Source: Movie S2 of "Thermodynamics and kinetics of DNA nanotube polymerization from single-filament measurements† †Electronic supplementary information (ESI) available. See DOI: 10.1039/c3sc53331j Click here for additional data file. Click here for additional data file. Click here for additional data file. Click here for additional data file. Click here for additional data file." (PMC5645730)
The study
The authors use total internal reflection fluorescence (TIRF) microscopy to film nanotubes made of synthetic DNA tiles in solution, and measure how their lengths change at different free tile concentrations and temperatures. No cells are present.

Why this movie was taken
It accompanies the description of the crowding agent. The study adds methylcellulose (0.3% w/v in its assays) to keep nanotubes close to the glass, where the TIRF illumination and focal plane lie. Here a high concentration of tiles (500 nM) was completely melted and then annealed fast, with crowding agent present. Tiles in the study's assays carry the fluorophore Cy3, so bright signal in this single greyscale panel should be labelled DNA, free in solution or assembled; the label and temperature are not stated for this particular movie. A clock is printed in the frames, from 0 to 540 s, over 109 frames (about 5 s apart on average). Scale bar 20 µm.

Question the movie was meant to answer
What do DNA tiles at high concentration do near the glass after melting and fast annealing in a crowded solution, and how do any structures that appear behave towards one another over time?

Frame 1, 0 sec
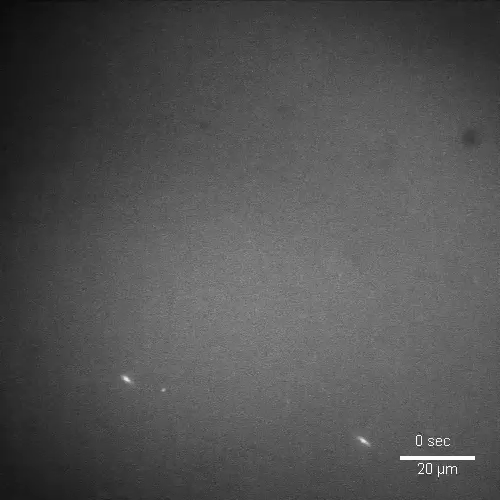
The system is a solution of DNA tiles, small rigid assemblies of synthetic strands whose short single-stranded sticky ends pair with those of neighbouring tiles. In related tile systems, the tiles form a lattice that closes into a hollow tube several tiles around. Starting a tube is slow because a small cluster holds each tile by too few bonds, whereas an existing tube can grow by adding tiles at its ends or by joining another tube end to end. Melting erases earlier assemblies, and fast cooling of 500 nM tiles should leave them strongly supersaturated, favouring many nuclei at once. Methylcellulose adds a depletion force: excluding the polymer from the gaps between surfaces pushes tubes toward the glass and could also push them against each other. The movie tests whether that second effect matters.

At this moment the tiles appear mostly unassembled, or in assemblies too small or too far from the glass to resolve: labelled DNA gives a diffuse haze, uneven probably because of illumination, with no filaments. Only three compact bright objects stand out, two of them elongated to about 3–4 µm. They could be early tubes, small aggregates or unmelted remnants; their similar tilt could also reflect drift during exposure, so one frame cannot identify them.

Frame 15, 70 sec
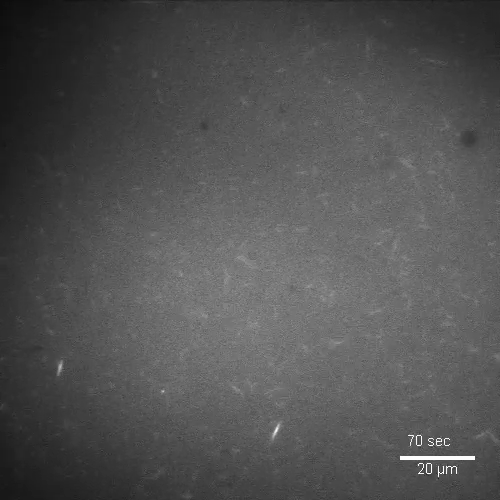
Labelled DNA has begun to appear near the glass as filaments. Sparse, faint streaks become detectable from about 25 s, and by 60–70 s many short filaments, mostly a few micrometres long, are spread across the field. Their near-simultaneous appearance in many places fits widespread nucleation in a supersaturated tile solution, followed by tile addition and perhaps end-to-end joining. Methylcellulose may also be driving tubes formed deeper in solution to the surface, so their rate of appearance is not a clean nucleation rate. The haze remains, probably because many tiles are still free. The new filaments are blurred and change between frames, as expected if they still diffuse freely, and no stable clustering is visible.

The two bright rods turn independently, which argues against my drift explanation for their shape. Both also travel roughly 20 µm the same way while the small spot stays put, suggesting flow past a particle stuck to the glass. Their brightness relative to the new filaments suggests several tubes side by side or compact remnants.

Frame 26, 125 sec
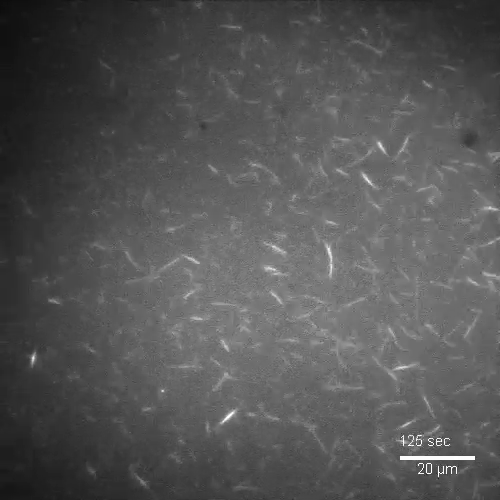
Assembly near the glass is now accelerating: filaments grow steadily more numerous and brighter, and by 125 s many span 3–8 µm. Tile addition alone probably supplies little of that length. In the study's companion movies at 38.3 °C, a tube gains only about 2–3 µm in 37 min at 400 nM tiles and loses roughly 0.17 µm per minute with none, which implies addition of about 0.3 µm per minute at 500 nM. The temperature here is unknown, but joining among many small tubes and arrival of more tubes at the surface look more important. The haze stays level over this interval, so no loss of free tiles is detectable yet.

Brightness now varies widely between filaments, as expected if some are several tubes side by side, although closeness to the glass also matters. One compact rod, about 4 µm long until 105 s, is about 7 µm at 110–120 s and a gently curved filament of nearly 10 µm at 125 s. A fainter tube lies against its lower end at 120 s, so the steps suggest joining or partial overlap with neighbours; a tilted tube settling flat could also look longer. Other filaments cross or touch, but lasting attachment is not yet shown, so depletion-driven bundling remains only a possibility.

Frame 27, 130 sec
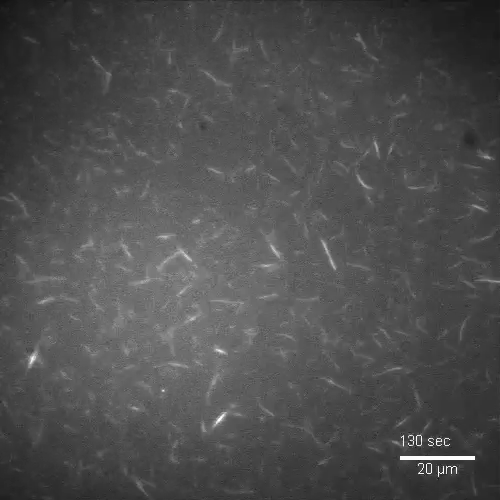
The tubes behave as flexible, mostly free polymers over these 5 s, and the population does not clearly advance. The filament of nearly 10 µm goes from curved to almost straight while staying about 9 µm long, as expected from thermal bending. Because it moves as one piece, a chance crossing or settling tube is less likely, and lasting attachment, end to end or partly side by side, more so.

Contacts between tubes have different fates. Two filaments that met at an angle in the lower right are no longer together, and the brighter probably remains alone, so touching alone need not bind them. Another angled pair, left of centre, keeps its V shape while shifting slightly, hinting at a joint, though two frames cannot prove one.

The illumination has shifted leftward, so the extra filaments on that side are not by themselves evidence of growth. The leftmost bright rod, however, now carries faint arms and looks longer, so thinner tubes may be meeting it there.

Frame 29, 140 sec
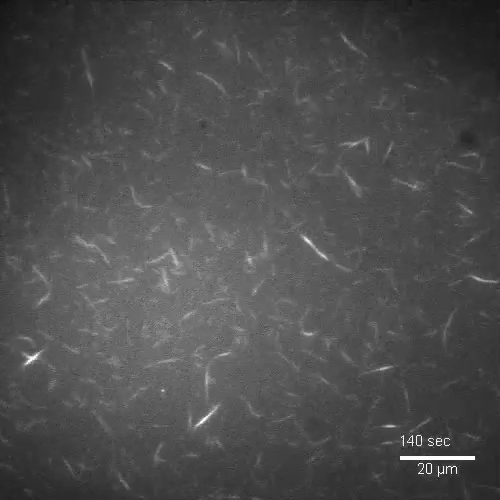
Tubes are now meeting at both their ends and their sides, and several of these contacts last. Below centre, a short bright filament approaches a longer, dimmer one, and by 140 s they form a continuous bent line of about 15 µm. The straight 9 µm filament now lines up with a dimmer tail, together about 16 µm; the brightness step suggests a bundle meeting a thinner tube. Both contacts are too recent to tell a bond from chance alignment.

The V left of centre has survived while moving and changing its angle, strengthening the case for a flexible joint. In the upper left, a bent pair has probably straightened into one line of similar total length, as a hinge might if the ends aligned and their sticky ends paired.

The bright lower rod extends from about 5 to 9 µm, too fast for tile addition. A short tube that had drifted beside its lower end now touches it and sticks out as a side arm, so capture of neighbours is the likelier source. The leftmost bright rod is crossed by thinner tubes in a small star, another early hint that methylcellulose depletion is clustering tubes.

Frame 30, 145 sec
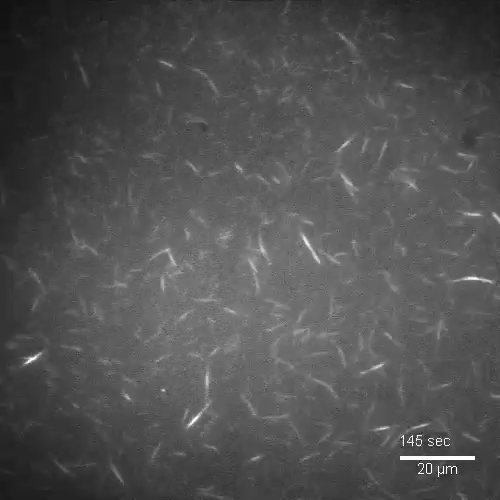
Contacts between tubes are now being sorted into brief encounters and ones that last. The dimmer tail that lined up with the straight 9 µm filament now lies clearly apart from it, so that contact was chance alignment, not joining. In the upper right, a bent pair has also come apart into two separate tubes. By contrast, the V left of centre still holds its corner, which further supports a real joint.

Below centre, the bright rod has moved to meet the lower end of the upright tube, making a bent chain of roughly 17 µm. At the far right, a filament is now about 11 µm long, arched and brightest in the middle, as two partly overlapping tubes would be, although it was previously near the field edge. The leftmost rod's crossing filaments have gone or folded along it; depletion could favour such alignment, but dimmer illumination there may also hide them. The light has moved back rightward, so the brighter filaments at that side do not show faster assembly.

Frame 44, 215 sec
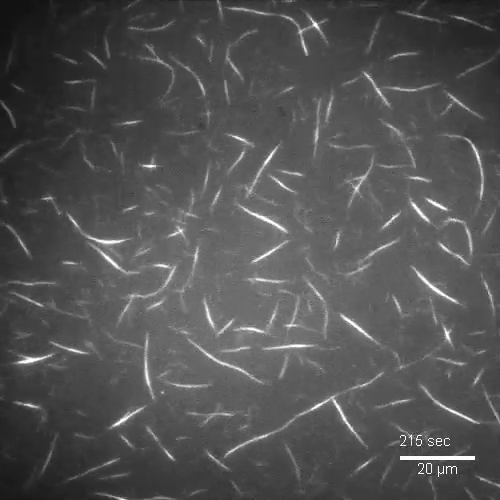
Side-by-side joining is now clearly under way, and assembly near the glass has coarsened: many short, faint tubes have given way to fewer but longer, brighter ones, commonly 8–20 µm. On the bright lower rod, the side arm holds its angle until about 175 s and folds down flat by about 195–205 s, leaving one thick rod of about 11 µm. The leftmost rod's crossing tubes close onto it too, and it lengthens from about 5 to 10 µm. In the upper right, several splayed tubes gather into one bright bundle around 195–205 s. These events fit methylcellulose depletion pulling neighbouring tubes together.

Length and bundling are linked. Below centre, a curved tube of roughly 30 µm at 180 s meets another and by 205 s forms a nearly straight filament of more than 45 µm. The stretch of about 8 µm where they meet is about twice as bright as the rest, so the two probably overlap side by side instead of abutting. Another tube's end rests against its side. The arched tube at the right lengthens from 11 to about 17 µm, partly as a thin tube crossing its end folds in.

Many contacts still fail. The straight central tube and its neighbour stay a few micrometres apart until they touch at about 185–190 s, then separate. The 17 µm rod-and-upright chain also came apart.

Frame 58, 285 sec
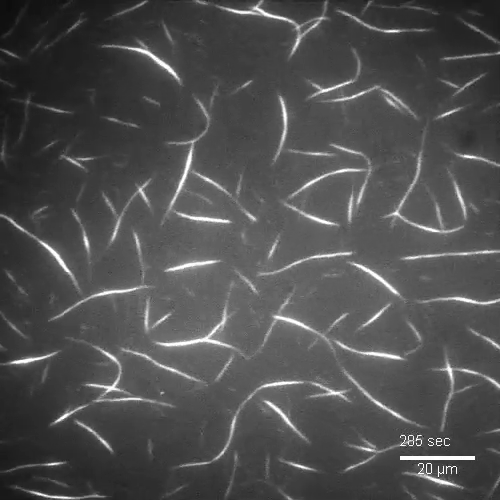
Bundling side by side becomes clearer, supporting the idea that methylcellulose pushes tubes against each other as well as toward the glass. Near the centre, two almost parallel tubes at 250 s close up by 285 s into one filament about 15 µm long, with brightness close to the sum of the two. Below and left, two tubes zip into a Y: between 275 and 285 s its bright stem lengthens by roughly 4 µm while the arms stay splayed. Depletion favours this because each extra length of contact frees volume for the polymer.

End-to-end joining probably continues. Left of centre, a bright piece and a dimmer one separated by a gap at 260 s form a smooth filament of about 28 µm by 275 s, still intact at 285 s. Its length is close to the two pieces added together, so they overlap little if at all. Short tubes are scarcer, as both processes would cause.

The tube resting against the 45 µm filament has come away, so that contact did not last. The long filament now bends into an S, showing its flexibility.

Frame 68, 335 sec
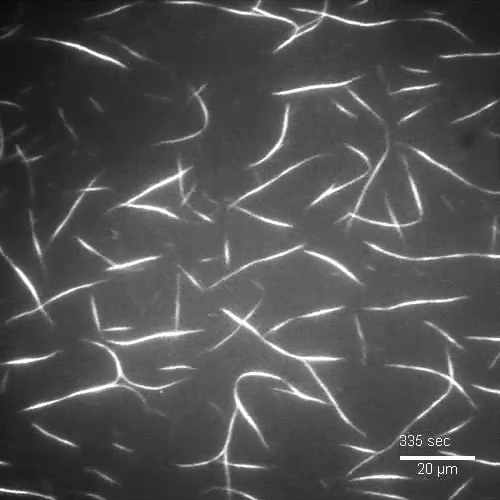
Bundling is now the clearest change: tubes that meet at a shallow angle zip together along their sides, as expected if methylcellulose depletion favours longer contact. In the upper middle, two angled tubes become nearly parallel by 310 s and merge by 320 s into one brighter filament of about 23 µm. Right of centre, a fork's shared stem lengthens from roughly 16 to 25 µm while both arms shorten, mostly by 320 s. In the lower left, tubes curve tangentially into a bright common stem, forming a branched junction.

The Y has closed completely: its two arms come together between 300 and 310 s, leaving a single curved bundle. A third, thinner tube that had lain against one arm now stands on that bundle almost at right angles, touching by its tip. Shallow contacts are therefore completed while a steep one stays a point contact.

The S-shaped filament bends into a hook, and a bright rod now touches its side, too recently to count as bundled. Flow carries many tubes about 12 µm the same way while a few hardly move, so it probably helps bring tubes together.

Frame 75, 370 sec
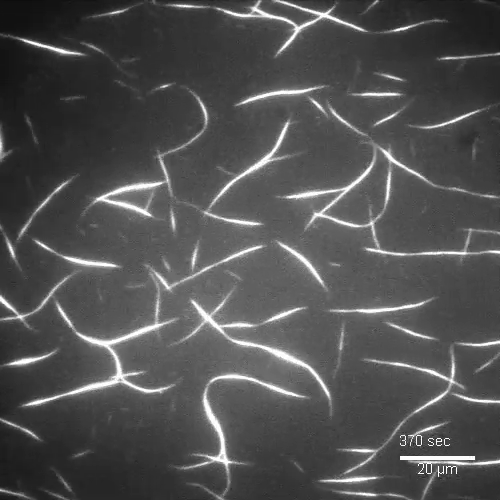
Zipping now dominates: tubes that touch at shallow angles close along their sides within 10–25 s, as expected if each extra micrometre of contact gains depletion free energy. Below centre, a fork's short arm folds onto its neighbour by about 355–360 s, leaving one thick, bent bundle. The rod touching the hooked filament, about 13 µm long, zips down onto the hook's stem by 360 s, so that contact did become bundling. A shorter tube near the hook's free end folds in over the same period.

Bundles are also linking into a network. In the lower left, a tube curves into the branched junction's upper arm, connecting what were separate groups. Above centre, two tubes form a Y with a shared stem. Left of centre, a zigzag of short tubes straightens into a smooth line of about 24 µm, either joined end to end or partly overlapped.

Angle still matters: a steep, X-shaped crossing drifts with the flow without zipping, probably because bending the tubes into alignment would cost too much.

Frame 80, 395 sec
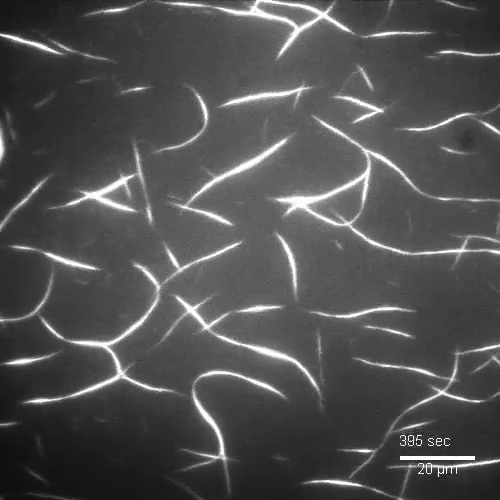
The bundles are now linking into an open network with closed meshes, because zipping continues wherever geometry allows while flexible tubes bend to bridge neighbouring groups. Right of centre, a short tube turns and by 395 s lines up smoothly between the hooked tube and a long horizontal one; end-to-end joining or overlap could explain this. Beside it, two bundles pull together within the last 5–10 s into a thick, bright knot that closes a loop.

In the lower left, the branched junction's right arm bends upward and merges into a smooth arc with the neighbouring V by 390 s, tying two groups together. The Y above centre finishes zipping by about 380 s into a single bundle of roughly 30 µm.

End contacts remain less reliable: the large hooked tube left of centre loses its partners at both ends. The X-shaped crossing still has not zipped. Several free tubes drift about 6 µm while the branched junction stays nearly in place, suggesting that the network resists flow or sticks to the glass.

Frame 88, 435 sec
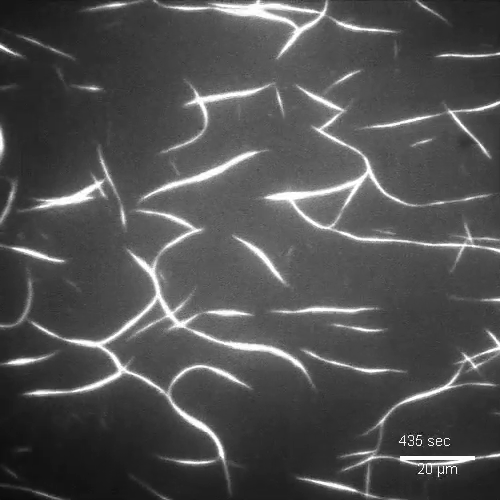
The network now grows by capture: flow carries free tubes up to about 14 µm past, while the lower-left junctions hardly move, so drifting tubes run into it and stick. Left of centre, the long wavy tube's end reaches the upper junction by about 415–420 s. Two short arms there then zip together by 430 s, leaving one bright, continuous stem. The hooked tube likewise drifts onto the junction's lower right arm and merges tangentially, bringing a third group in.

The crossing at far left closes from an X of roughly 40° to a narrow splay by 435 s, mostly after 415 s. The steeper X on the long wavy tube still has not zipped, so the difference fits a bending cost that grows with angle, though two crossings are few.

Right of centre, the closed mesh survives, but its curved strut pulls straight by 420 s, probably because zipping at the corners takes up slack and puts it under tension. Sharp tip-to-tip contacts, including a new zigzag, last 15–20 s, but may be only contacts rather than bonds.

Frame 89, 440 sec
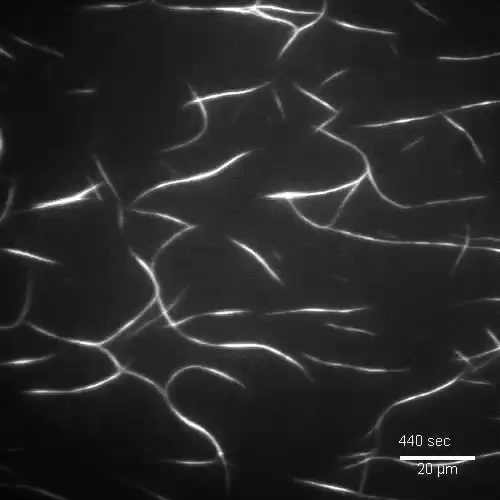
Over these 5 s the network keeps its shape while two earlier crossings move toward bundles. At far left, the narrow splay closes almost completely into one thick bundle. On the long wavy tube, the thin tube that formed the steep X has turned until it runs nearly parallel to the junction's lower-left arm. A steep crossing may thus be resolved by the free tube swinging onto a different neighbour. Left of centre, a free tube about 20 µm long passes the upper arm of the large junction, but a gap of several micrometres remains, so it is not captured.

In the lower right, a fork point moves about 3 µm toward the field edge as its stem straightens, consistent with a little more zipping. Upper right, a tube meeting its neighbour at a steep angle goes from straight to bent, perhaps the start of alignment, though flow or thermal bending would look the same.

Free tubes slide up to about 5 µm while the lower-left junctions barely move, again suggesting anchorage. The closed mesh and zigzag persist. Haze and tubes dim together, too abruptly for tile depletion, so illumination or exposure has probably changed.

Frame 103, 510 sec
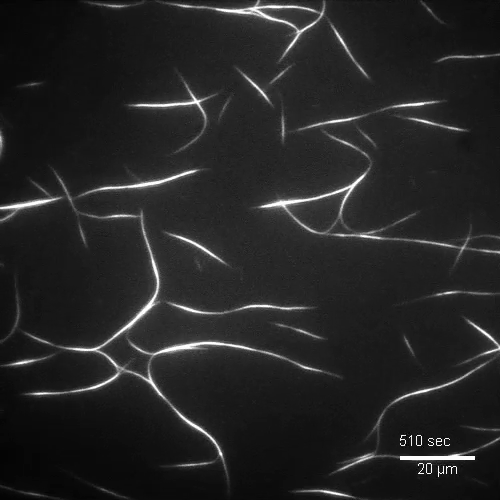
The network now remodels by exchanging partners, so bundling remains favourable overall although individual contacts can still slide or open. The thin tube of the steep X merges with the junction's lower-left arm by 450 s, so it was bundled by a neighbour it met at a shallow angle. Left of centre, the upper stem and the lower-left arm zip into one smooth, thick bundle by about 475 s. As their contact lengthens, the long wavy tube's branch point slides down that bundle. From about 485 s this tube also zips along the neighbouring hooked one, and by 510 s its old end barely touches the stem: depletion gain has probably been traded from one partner to another. The study's companion movie caption also reports bundled tubes sliding along each other.

End-to-end joining, or a short overlap, continues too: two horizontal tubes close their gap by 500 s into a wavy filament of roughly 40 µm.

Right of centre, a free-swinging arm folds inward, partly merges with the mesh strut and by 510 s runs onto the long horizontal bundle.

The zigzag breaks apart by 475–485 s, so those tip contacts were not stable bonds.

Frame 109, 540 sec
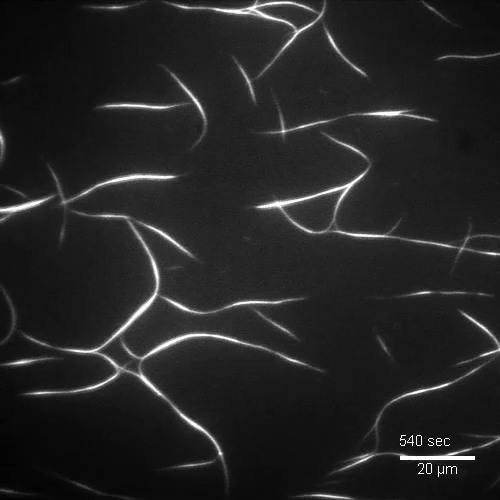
The network is still coarsening when the movie ends, because both side-by-side zipping and probable end-to-end joining continue. In the upper right, a free tube about 20 µm long drifts into the neighbouring bundle, forms a fork by 525 s and then zips. By 540 s roughly half its length runs along the bundle as a bright stem, as depletion would favour. On the closed mesh, a branch point slides about 6 µm along the long horizontal bundle as the free arm folds onto it, and the strut's two feet close together.

At the top, a short free tube becomes continuous with a network arm by 515 s, roughly doubling its length. This contact holds for 25 s, favouring a joint or overlap.

Crossing alone still does not bind: a drifting horizontal tube slides out of an X until only its tip touches its partner. Left of centre, another free tube just reaches a network corner by 540 s, too late to judge. The lower-left junctions persist, so the crowded tubes end as a mixture of free filaments and branched, rearranging bundles.

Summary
DNA tiles bind one another through short sticky ends, and the filaments they form here are probably hollow tubes, as in related tile systems. At 0 s the labelled tiles gave mostly haze, with three compact bright objects. Faint filaments were detectable from about 25 s and widespread by 60–70 s, as expected if a supersaturated solution nucleates in many places, although tubes arriving from deeper solution would also contribute. Crossing and touching tubes appeared from about 130 s, and side arms folded flat onto bright rods by about 205 s, so sideways joining began while tubes were still short. By 215 s fewer, longer tubes (commonly 8–20 µm) had replaced many short ones. Joining and overlap probably supplied most of that length: in the study's companion movies at 38.3 °C, tile addition is only a few tenths of a micrometre per minute. The jump from 30 to over 45 µm between 180 and 205 s left a doubly bright stretch, as overlapping tubes would. From about 250 s zipping was common, probably because methylcellulose gains free volume as contact lengthens. From about 370 s, bundles linked into branched networks, including a closed mesh by 395 s. These captured tubes and exchanged partners until 540 s, when free filaments still remained.

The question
At high concentration in the crowded solution, tiles assemble into many short filaments near the glass, which join end to end and side by side, forming bundles and an open, rearranging network. The movie shows that nucleation comes first but that lengthening and bundling overlap: compare 0, 140, 215, 285 and 435–540 s. Between 230 and 435 s the number of separate visible filaments or groups falls about fourfold and their total traced length by about a fifth, while they brighten, as overlap predicts and end-to-end joining alone would not. The zipping sequences at 250–285, 300–335 and 345–370 s show the attraction best. The authors attribute this joining to the crowding agent. Methylcellulose similarly bundles actin above 0.2% w/v, although that study thought simple depletion might not be the whole cause [PMC2443286]. Without a matched sample lacking methylcellulose, this movie alone cannot separate depletion from ion-mediated attraction or concentration. Flow, changing illumination and unseen deeper tubes prevent reliable growth or nucleation rates.

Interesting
First, bundled contacts can be exchanged. Between 475 and 510 s the long wavy tube's branch point slid along one bundle while the tube zipped onto its hooked neighbour. Side contacts may therefore be weak enough to slide, letting the network relax; the companion movie's caption also reports sliding after joining. I am fairly confident of the exchange, less of its cause. Varying methylcellulose and tracking branch points would test it.

Second, contact geometry seems to set outcome: shallow contacts zip within 10–25 s, while steep crossings persist or separate. A 40° crossing closed after 415 s, and a steep X ended when its thin tube swung parallel to another arm and merged by 450 s. Confidence is moderate; scoring many contacts by angle, with flow stopped, would test this.

Third, the lower-left junctions hardly moved from about 395 s while free tubes drifted past. They may be stuck to the glass, making network growth partly surface-dependent, or simply drag more. Confidence in anchorage is low to moderate; reversing the flow and comparing passivated glass would help.

